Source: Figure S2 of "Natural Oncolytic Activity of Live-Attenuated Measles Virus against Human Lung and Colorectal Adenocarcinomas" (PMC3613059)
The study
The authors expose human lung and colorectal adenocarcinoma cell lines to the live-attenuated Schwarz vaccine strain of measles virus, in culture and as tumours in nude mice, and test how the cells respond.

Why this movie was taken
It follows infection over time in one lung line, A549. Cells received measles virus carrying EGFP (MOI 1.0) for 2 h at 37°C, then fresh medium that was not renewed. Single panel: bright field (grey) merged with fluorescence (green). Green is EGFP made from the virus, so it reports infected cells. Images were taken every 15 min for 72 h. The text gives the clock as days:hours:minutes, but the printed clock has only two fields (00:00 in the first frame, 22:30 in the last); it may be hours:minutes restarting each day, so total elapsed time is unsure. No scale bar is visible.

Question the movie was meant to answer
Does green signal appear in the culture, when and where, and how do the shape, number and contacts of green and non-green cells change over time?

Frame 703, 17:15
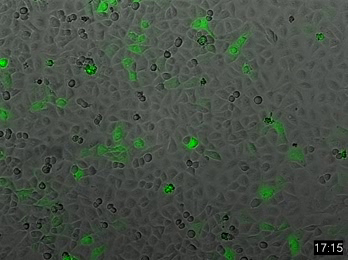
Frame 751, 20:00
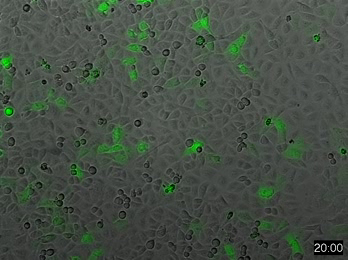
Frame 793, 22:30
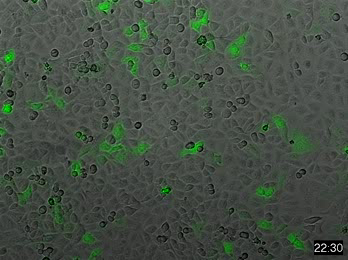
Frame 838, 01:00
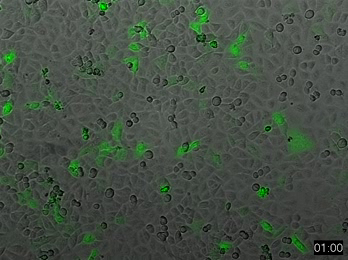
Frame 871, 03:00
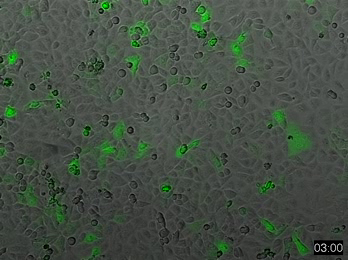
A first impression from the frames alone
EGFP enters neighbouring cell-sized areas in two abrupt steps. Frames, with measurements from the earlier notes: between 19:45 and 20:00 on day 2 EGFP fills an adjoining area, the first cell dims by about a quarter and the summed signal rises by under a tenth. A second area fills between 22:15 and 22:30 with slight core dimming. Established: measles H and F fuse infected cells with neighbours, and soluble EGFP mixes through the opening. Inference: this near-conserved sharing fits two sequential fusion events about 2.5 h apart, and new synthesis should not be this fast. Membranes and nuclei are unresolved.

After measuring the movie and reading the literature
Infected lung cells merge in sudden steps
In one patch of measles-infected lung cancer cells, green protein spread suddenly into neighbouring cell-sized areas three times, as expected if the virus fuses cells together, and the original paper already reports such fused groups of two to five cells.

The tests that would settle fusion (a membrane marker, a nuclear marker, a fusion inhibitor or an uninfected culture) do not exist in these files. What can be tested is whether green protein enters new areas abruptly while the donor loses it.

Measles virus places its attachment and fusion proteins on the infected cell's surface, so the cell can fuse with neighbours and share soluble EGFP. The first reader saw two such events in an A549 patch. Both are real, and there was an earlier third. In 3 of 3 steps the recipient's rise is the largest in the movie for that area, the donor falls to 0.55, 0.56 and 0.84 of its expected value, and the summed signal stays within 4% of its prior trend. The neighbouring green cell does not step, image drift is under a pixel, and the steps coincide with no global colour jump. The 'first cell' had probably already joined another at frames 631-637.

An unsupervised scan of the A549 movie gave seven hits: these three, one similar event elsewhere, and three that look like rounding or displaced cells. In Caco-2, two of seven hits are inspected step-fills. At the three sites outside the patch the donor also dims, but the sum rises 10-16% above trend. Near-conservation is therefore shown for this one patch and not as a rule.

Sequential fusion is the best explanation, at about 88%. Step 2 needed care, because its small area lies between two green cells; the patch fits as donor better than the upper-left cell. Spreading of a single cell is unlikely given abrupt fills in different directions onto occupied ground, although the patch does drift for two hours after step 1. Pores with membranes largely intact remain possible. Later contraction of the patch as one body favours fusion.

The biology is already in the source paper, which says A549 cells 'only formed small syncytia resulting from fusion of two to five tumor cells', citing this movie. Figure 1(b) shows this very patch at 48 h and its rounded remnant at 72 h. Three joinings imply at least four cells, within that range. Figure 2 shows high CD46 on A549; Figures 3 and 4 concern tumours. Rapid flow of GFP from measles-infected cells into neighbours is also in print. What is left is a small measurement of a reported process.

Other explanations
1) A single cell spreading or migrating, about 5%. For: the patch drifts for 2 h after step 1, and step 2 is small. Against: three abrupt fills, in different directions, onto ground already covered by the monolayer.

2) Pores or bridges leaving membranes largely intact, about 6%. For: measles does this in airway epithelium; membranes unresolved here. Against: in transformed monolayers full fusion is the norm, and the patch later contracts as one body.

3) New EGFP synthesis in a separately infected neighbour, under 1% as the sole cause. For: sums exceed trend at 3 sites outside the patch. Against: abrupt rise coincides with donor loss in 3 of 3 patch steps.

4) Focus, compression or display artefact, under 1%. For: chroma is blocky; two Caco-2 hits fall on the same transition, 239->240, so a time gap there is not excluded. Against, for A549: neighbours do not step and the change lasts hours.

5) Upper-left cell as donor for step 2: tested and disfavoured.

6) Debris or leaked EGFP: the dark debris was beside the patch before and after, and the fill keeps a bounded shape.

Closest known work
PMC3613059 (source; passages opened; all four figures viewed): same movie, reports A549 syncytia of two to five fused cells. Differs: no kinetics or intensities.

PMC6879720 (passages opened): nearest outside paper. Recounts that GFP 'rapidly flows from infected into adjacent cells' in measles-infected airway epithelium, and that in immortalised monolayers fusion pores expand rapidly into syncytia. Differs: primary columnar cells, pores without syncytia.

PMC11426520 and PMC6723339 (not opened; listing only): measles syncytia and F/H-driven fusion as established background.

Left as new: only the measured steps, donor loss and near-conservation in one patch.

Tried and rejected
- Codec jump: global green change at the two steps (1.25, 1.50) lies within the ordinary 0.78-1.68; rejected.
- Drift and focus: rejected.
- Further step at frame 832 (a check map): small edge change, not counted.
- The scan's own donor-ring values were +5% and +19% for the two reported steps, against the reading; the ring includes mixed pixels next to the fill. Explicit donor masks gave dimming in both.
- Remaining scan hits inspected: A549 463, 691 and 1174 are rounding or displaced cells; Caco-2 147, 231, 258 and 269 are ambiguous or moving bodies; Caco-2 239 at (340,151) could be another fill but was not measured. None counted.
- Caco-2 259->260: broad donor mask 0.94, bright lobe 0.83, sum 1.10; supportive but not conserved.
- Upper-left cell as donor of step 2: donor 0.96, sum 1.13; disfavoured.

